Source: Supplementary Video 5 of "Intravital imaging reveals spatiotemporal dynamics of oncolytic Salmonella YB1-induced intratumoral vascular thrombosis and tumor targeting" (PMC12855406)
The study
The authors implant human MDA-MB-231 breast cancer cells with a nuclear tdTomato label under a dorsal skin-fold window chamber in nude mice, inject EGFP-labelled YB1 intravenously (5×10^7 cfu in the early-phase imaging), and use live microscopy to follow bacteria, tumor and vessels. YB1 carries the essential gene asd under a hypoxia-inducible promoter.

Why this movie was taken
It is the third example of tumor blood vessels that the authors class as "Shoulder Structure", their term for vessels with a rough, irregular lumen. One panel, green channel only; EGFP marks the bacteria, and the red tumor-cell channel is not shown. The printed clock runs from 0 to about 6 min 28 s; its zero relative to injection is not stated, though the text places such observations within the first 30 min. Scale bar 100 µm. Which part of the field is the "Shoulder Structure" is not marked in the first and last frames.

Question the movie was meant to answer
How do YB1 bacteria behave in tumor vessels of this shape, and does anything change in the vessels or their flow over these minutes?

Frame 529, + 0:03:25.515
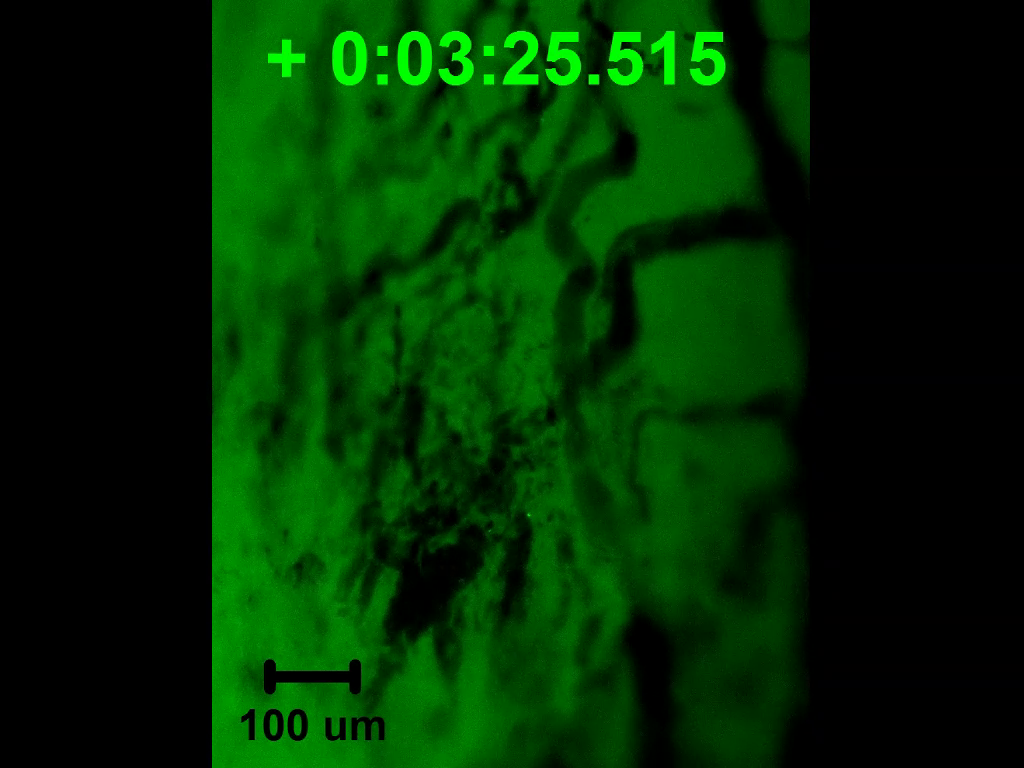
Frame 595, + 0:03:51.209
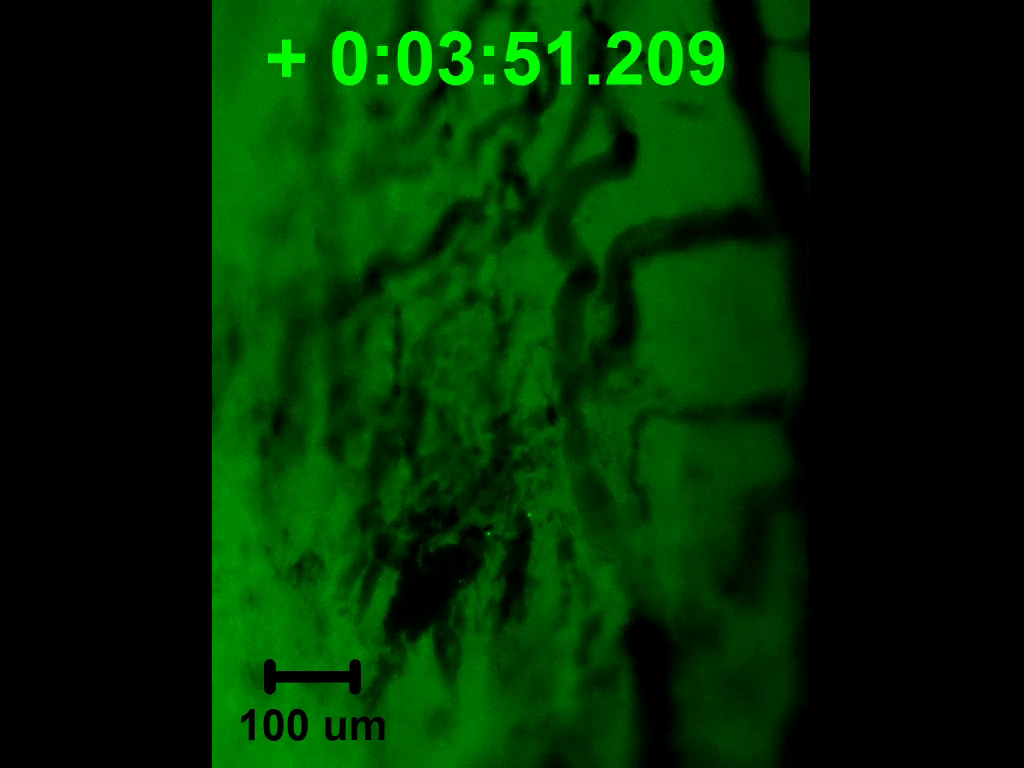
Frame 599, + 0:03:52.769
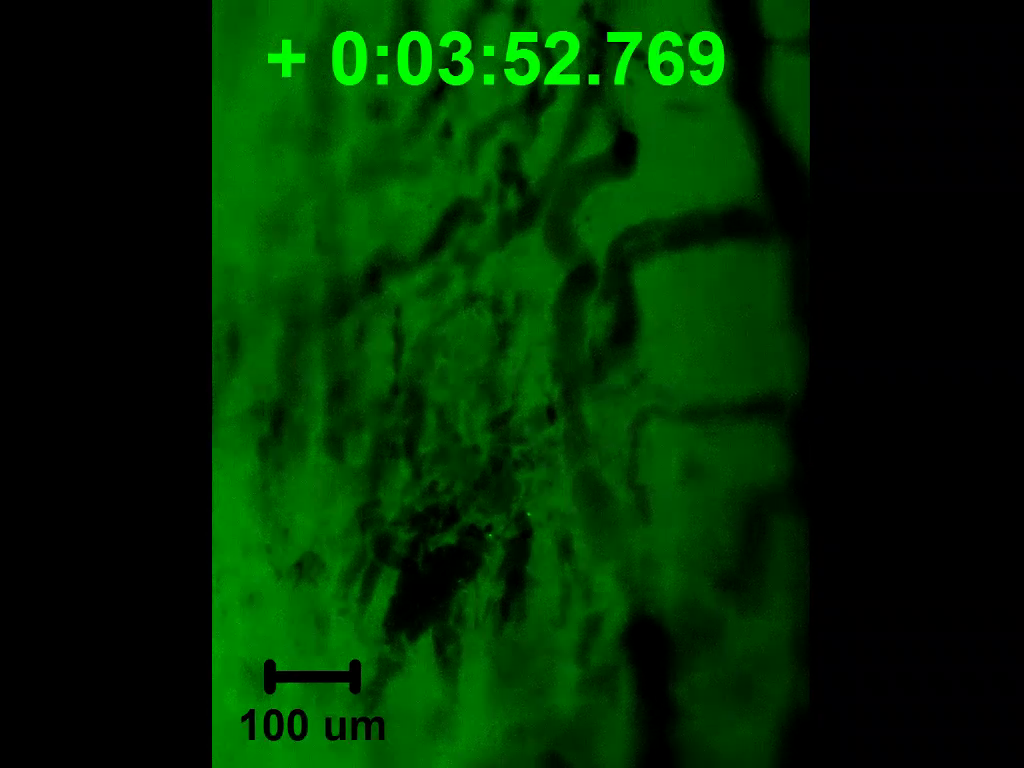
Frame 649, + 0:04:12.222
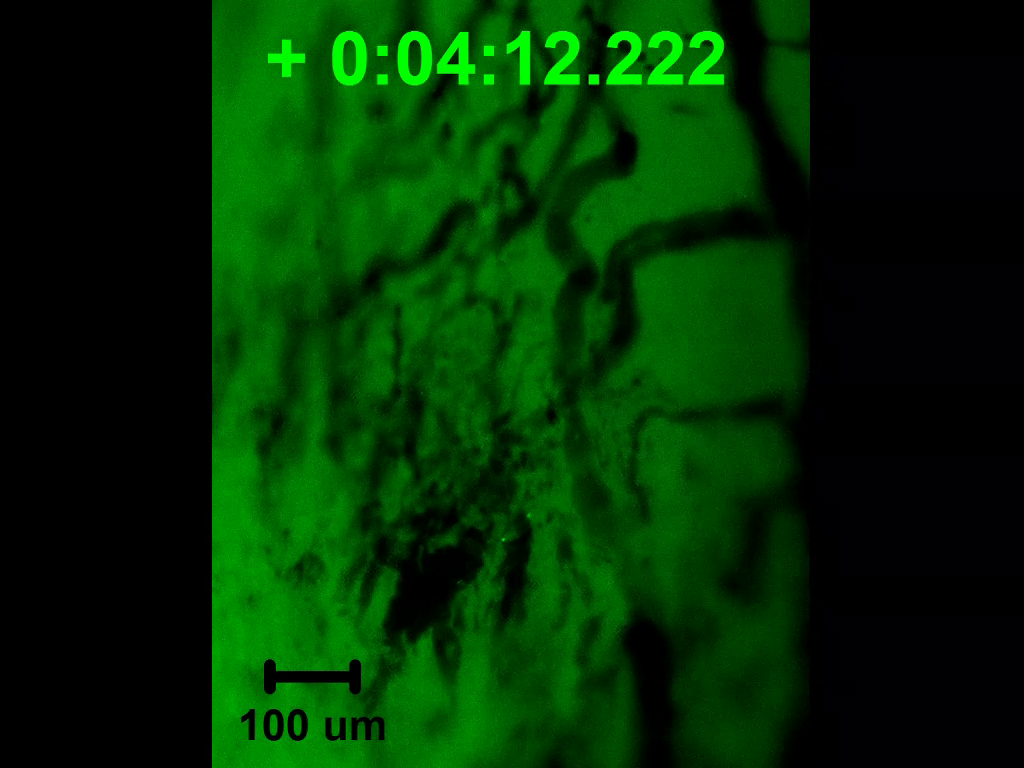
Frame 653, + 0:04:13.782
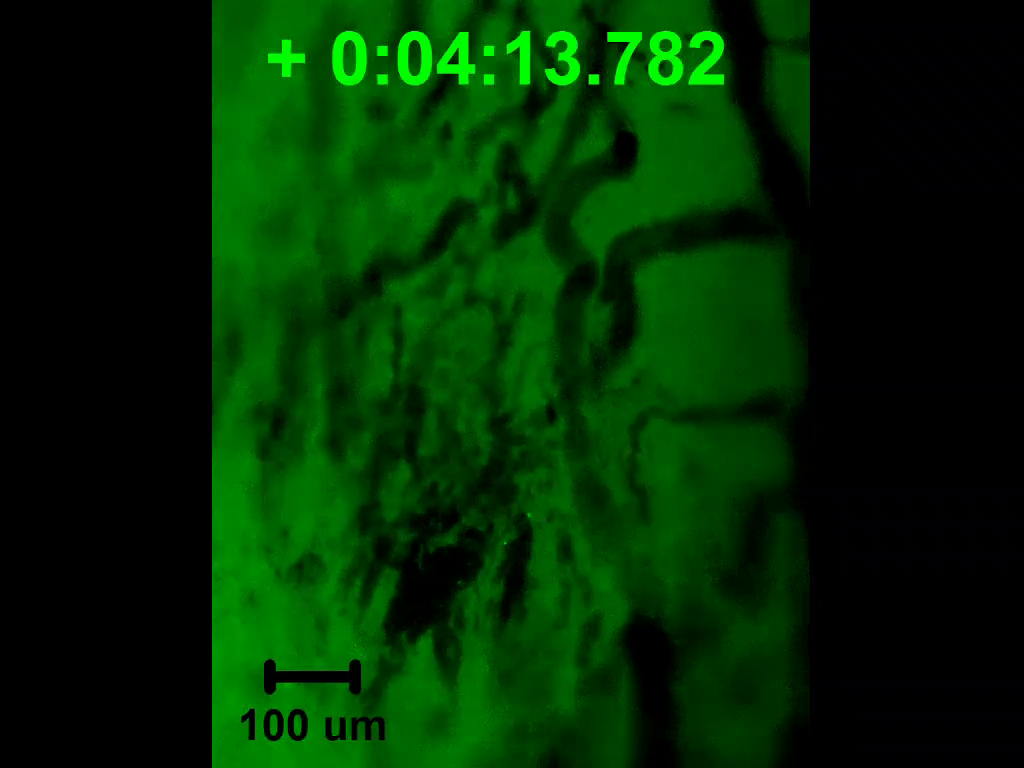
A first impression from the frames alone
The trunk switches to red-cell-poor blood in two steps, from upstream, while the neighbouring coil becomes richer in red cells. Seen: the trunk is uniformly dark to about 3:00, pales briefly near 3:01-3:05, partly refills, then pales lastingly from about 3:41. The outer width stays the same, and the coil does not pale and ends darker than it began. Established: hemoglobin absorption makes the column dark, and red cells divide unevenly at branches. Inference: the opposite changes and the ordered sweep fit a changed red-cell split or a partial block upstream better than constriction, focus or a plug at the bend. A rough-lumen channel upstream could be losing or diverting red cells and so starve a smooth vessel some distance away. A step that persists is less expected from ordinary fluctuation than a single pulse, but there is no bacteria-free control.

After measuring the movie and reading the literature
Vessel beside tumor tangle pales in two steps
One vessel beside a tangled tumor region turned paler in two sudden steps without narrowing, and at both steps, and at the partial recovery between them, a vessel above the tangle changed 2 to 4 seconds earlier, which suggests but does not prove that red cells were being rerouted upstream.

The needed controls are missing: no labelled red cells or dye, no 3D tracing and no bacteria-free animal. What follows concerns one vessel in one movie.

The first reader saw a smooth vessel beside a coil turn pale in two steps and proposed an upstream change in red-cell supply, with the coil gaining what the trunk lost. The trunk half is confirmed. After correction for movement and brightness, transmission through its descending limb more than doubles at 183 s, partly returns at 201 s and rises again at 221 s, staying high to the end. Width hardly changes and nearby tissue is stable. It was not uniformly dark before: the outer limb began paler, and smaller steps occur at 24, 38 and 120 s.

The coil half fails. Slow levels are opposite, but faster changes are nearly unrelated, the coil's signal is largely shared with dark structures across the field, and it shows no lagged response.

Maps of the change trace a route from a vessel above the tumor tangle, through the tangle, to the trunk. At one site on that vessel a similar change precedes the two palings and the refill, 3 of 3, by 2 to 4 seconds. The lagged correlation exceeds a fair shifted-time null, even with the second step left out. In the second step the order is upper vessel 215-217 s, tangle 218 s, trunk 221 s, outer limb 223 s. The dark stream in the upper vessel shifts sideways at these moments.

Several measurements go against a simple one-vessel account. Only 3 of 7 upper-vessel switches and 3 of 6 trunk steps pair. During the refill the two highest sites change after the trunk. Timing within the tangle is unresolved, a dark control region also correlated in the full data, and late in the movie the upper vessel darkens while the trunk pales further. Altered red-cell division upstream remains the best reading at about even odds; a shared upstream cause or second inflow is the main rival.

Nothing ties this to bacteria. The change partly reversed, and lasting density steps also occur in the authors' normal-vessel movie; the pattern with an upstream lead was shown in none of the five other movies.

The source paper does not describe it, nor do the figures opened. Uneven red-cell division and fluctuating red-cell flux in tumors are known. This is one example of a known kind, not evidence of YB1-induced thrombosis.

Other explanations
1. Common upstream cause or second inflow: upper vessel and trunk both respond to a pressure or flow change, without blood passing from one to the other. For: unmatched events, wrong-order refill, late discordance. Against: connected map trace and positive lag. About 20%.
2. Displacement of the upper vessel, or vasomotion, rather than a stream shift: paired pale and dark edges at (540,180) fit. It could explain the upper signal but not the trunk paling by itself. About 10%.
3. Bacterial trapping, endothelial injury or clot within or above the tangle: not excluded; the change partly reversed once and the outer limb was already paler at clock zero; no bacterium was tracked to a switch. About 10%.
4. Pale cell or plasma plug in the narrow link: slow pale stripes at ~102-110 and ~212-221 s, the latter just before step 2; but upper sites switch at 215-217 s, before the trunk. About 5%.
5. Focus, gain or display change: explains much of the coil signal and the contrast jump near 234 s; not the trunk steps, since nearby tissue and vessels do not step with them. About 5%.
6. The rough tangle starving the trunk, or a direct trade between trunk and coil (first reader): not established; the coil test is negative at all leads.

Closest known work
PMC7668105 (opened by passages) is the nearest: short, abnormal tumor branches make red cells split unevenly, giving hemodilution and hemoconcentration carried along the network; it cites earlier reports of hemodilution, plasma flow and fluctuating red-cell flux in tumors, mechanism unclear. Same: uneven red-cell split carried downstream in tumors. Differs: network imaging plus simulation, no second-scale switching event followed through a real network, no bacteria. What is left as new is only one recorded example with timing.
PMC6941945 (not opened, abstract): red-cell phase separation in an in vitro network.
PMC7571285 (not opened, abstract): a local diameter change redistributes red cells in an artificial network.
PMC8426228 (not opened, abstract): window-chamber tumor-vessel imaging method.
Search covers titles and abstracts in open PMC only; older window-chamber papers on red-cell flux may be missed.

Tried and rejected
Trunk-coil exchange: mostly slow trends plus a field-wide contrast component; no lagged coil response. Constriction: width within about 7%. Repeated or spliced frames: none among kept frames. Uniformly dark start: rejected. Plug at the bend: rejected by order. My first lag test compared a lag-maximised value with an unmaximised null; replaced by a check. Two stable states: dropped, since only 3 of 7 switches pair with the trunk and late levels diverge. Specificity to tumor vessels or YB1: dropped (no control).

